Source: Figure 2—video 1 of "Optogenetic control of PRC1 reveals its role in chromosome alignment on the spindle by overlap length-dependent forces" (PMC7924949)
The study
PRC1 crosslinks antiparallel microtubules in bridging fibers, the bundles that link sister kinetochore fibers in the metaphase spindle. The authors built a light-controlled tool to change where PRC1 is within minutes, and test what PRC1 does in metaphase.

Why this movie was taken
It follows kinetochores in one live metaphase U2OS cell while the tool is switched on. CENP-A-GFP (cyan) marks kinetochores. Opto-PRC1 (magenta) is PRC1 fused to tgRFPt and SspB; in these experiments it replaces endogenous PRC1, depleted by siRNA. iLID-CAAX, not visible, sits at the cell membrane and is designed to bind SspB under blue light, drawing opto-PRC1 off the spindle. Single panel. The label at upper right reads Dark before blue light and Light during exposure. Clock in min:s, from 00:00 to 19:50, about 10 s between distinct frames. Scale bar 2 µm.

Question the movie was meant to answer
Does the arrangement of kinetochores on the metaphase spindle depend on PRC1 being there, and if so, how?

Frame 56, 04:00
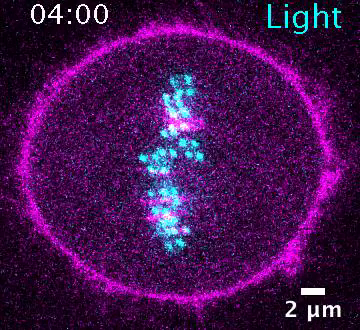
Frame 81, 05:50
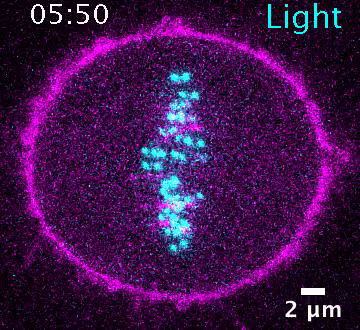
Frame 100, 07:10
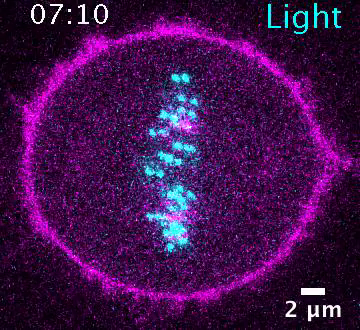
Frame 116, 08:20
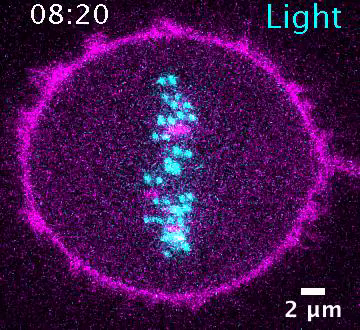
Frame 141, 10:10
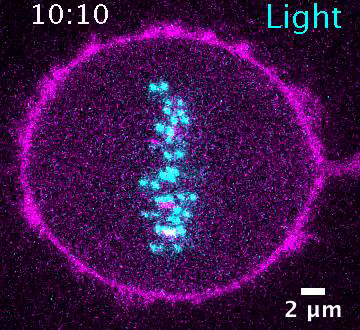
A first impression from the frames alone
Remnant opto-PRC1 lies off-centre on the same side as displaced sister pairs. Seen: faint opto-PRC1 beside protruding pairs at 04:00–05:50, again around 07:30–08:20, and a small remnant fading after 11:10 where a faint offset CENP-A pair appears, each displaced toward the same pole as its pair. Inference: the antiparallel overlap may shift with its kinetochores, so sister fibers and bridge could move as one mechanical unit, and an off-centre overlap might bias the forces on the two sister fibers. The order of movement is unresolved, and the 08:20 example vanished soon after, so the link is suggestive.

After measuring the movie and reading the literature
One leftover PRC1 bundle beside displaced chromosomes
While the crosslinker PRC1 was being pulled off one dividing cell's spindle, a single leftover PRC1 streak lay off-centre on the same side as nearby off-centre chromosomes for almost five minutes, but the other leftover bundles did not clearly do this.

The tests that would settle this cannot be run here: no tubulin or poles, one projection, no control movie with kinetochores and retained PRC1. The test that could be run, over all remnant bundles, gave no robust support. What remains is one streak in one cell.

Bridging fibers carry an antiparallel overlap, marked by PRC1, beside sister kinetochores. The source paper's model centres a displaced pair because the overlap is unequal on its two sides (Fig 6B). If the overlap travelled with the pair, that inequality would shrink.

The streak is real: 183 detections on the plate against 1 in equal cytoplasm, without kinetochore bleed-through. From 04:00 to 08:40 it lies left of the plate beside left-displaced kinetochores, reaching about -2 µm by 06:00; an unbiased repeat agrees. The reader's first two sightings are stages of this streak. The third fails: the late remnant is 0.3 µm off and lasts to at least 13:00. The upper bundle's offset is largely the red-green offset already present in the dark.

Across bundles, 4 of 11 tracks share the sign of their nearest pair. Correlation with local kinetochores depends on window width and weakens with a curved midline; without the streak at 0.7 µm it is r=0.15, p=0.33. In the second cell (Figure 1-video 1) an apparent association (r about 0.19) drops to 0.11-0.16, p=0.09-0.15, with a curved midline. Plate shape may explain most of it.

Even for the streak, identity is uncertain. The neighbouring pair is 0.1-0.4 µm away at first, but 0.8-1.3 µm later, the published distance of neighbours rather than own bridges. The mean of all nearby kinetochores returns towards the plate while the streak stays out. Only the left-hand pairs match.

Kinetochores seem to move first: the streak's position correlates best with theirs 90 s earlier. One drifting trajectory cannot prove order, but it does not favour an off-centre overlap pushing the pair.

The principle is already published: PRC1 on a bridge moves with its kinetochores after laser cutting, in 45 cells. The source paper measures overlap length from the equator and bundle tilt after PRC1 return, and I found no comparison of bundle centre with pair centre during removal. Verdict: one suggestive instance of a known coupling; cause, mechanism and generality are untested.

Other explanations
1) Chance adjacency in a projection; L belongs to an unseen or other pair (one sits left below it at 07:20-08:40). FOR: growing gap, 4/11 same sign, r=0.15 (p=0.33) without L. AGAINST: 4.7 min persistence, axial match. Probability 0.35.
2) Plate curvature or tilt shared by bundles and kinetochores of one region. FOR: correlation rises with window size and falls with a curved midline in both cells. AGAINST for L: all-kinetochore mean near L is far smaller than L's offset. Likely explains most of the population signal; 0.1 as sole cause of L.
3) Uneven PRC1 loss along an overlap that itself stays put. FOR: the equatorial end vanishes at 05:00-06:00. AGAINST: the left end first extends about 1.4 µm (x 150 to 133), near the noise of a half-height edge. Not excluded without tubulin; 0.15.
4) Noise, bleed-through, colour shift: excluded for L (colour offset is in the opposite direction).

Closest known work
PMC4728446 (opened), nearest: after k-fibre cutting, PRC1-GFP moves with sister kinetochores (n=45 cells) and bridge, k-fibres and kinetochores move as a single entity. Same: PRC1 overlap accompanies its pair. Left as new: axial, not outward, displacement, uncut, during PRC1 removal; 1 streak only.
PMC7924949 (source, opened): misoriented bundles on return; model of unequal overlap; no centre tracking found.
PMC9364240 (opened in passages): unequal overlaps centre displaced kinetochores; distances 0.15 (own bridge) and 0.89 µm (neighbour); no PRC1-centre tracking in passages read.
PMC5845649 (opened in passages): review restating single-object movement.
PMC9640188 (search abstract only): k-fibre and bridge units.

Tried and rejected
Row-wise centroid correlation: no peak at zero separation (04:00-07:20 r=0.21 at 0, 0.60 with green 8 px above; 07:30-11:20 -0.27 at 0). Nearest-pair matching: null in main, positive in fig1-video1. Single-kinetochore y-shift test with straight midline looked positive in the second cell and lost support with a curved midline. In a check the curved-fit exclusion removed 25 observations rather than 30, because the same offset cut was applied to a different midline. First L tracking picked rows on the left only; the whole-plate repeat agrees, though its y path is still chosen by eye. Lead/lag was first omitted, now run, one trajectory.

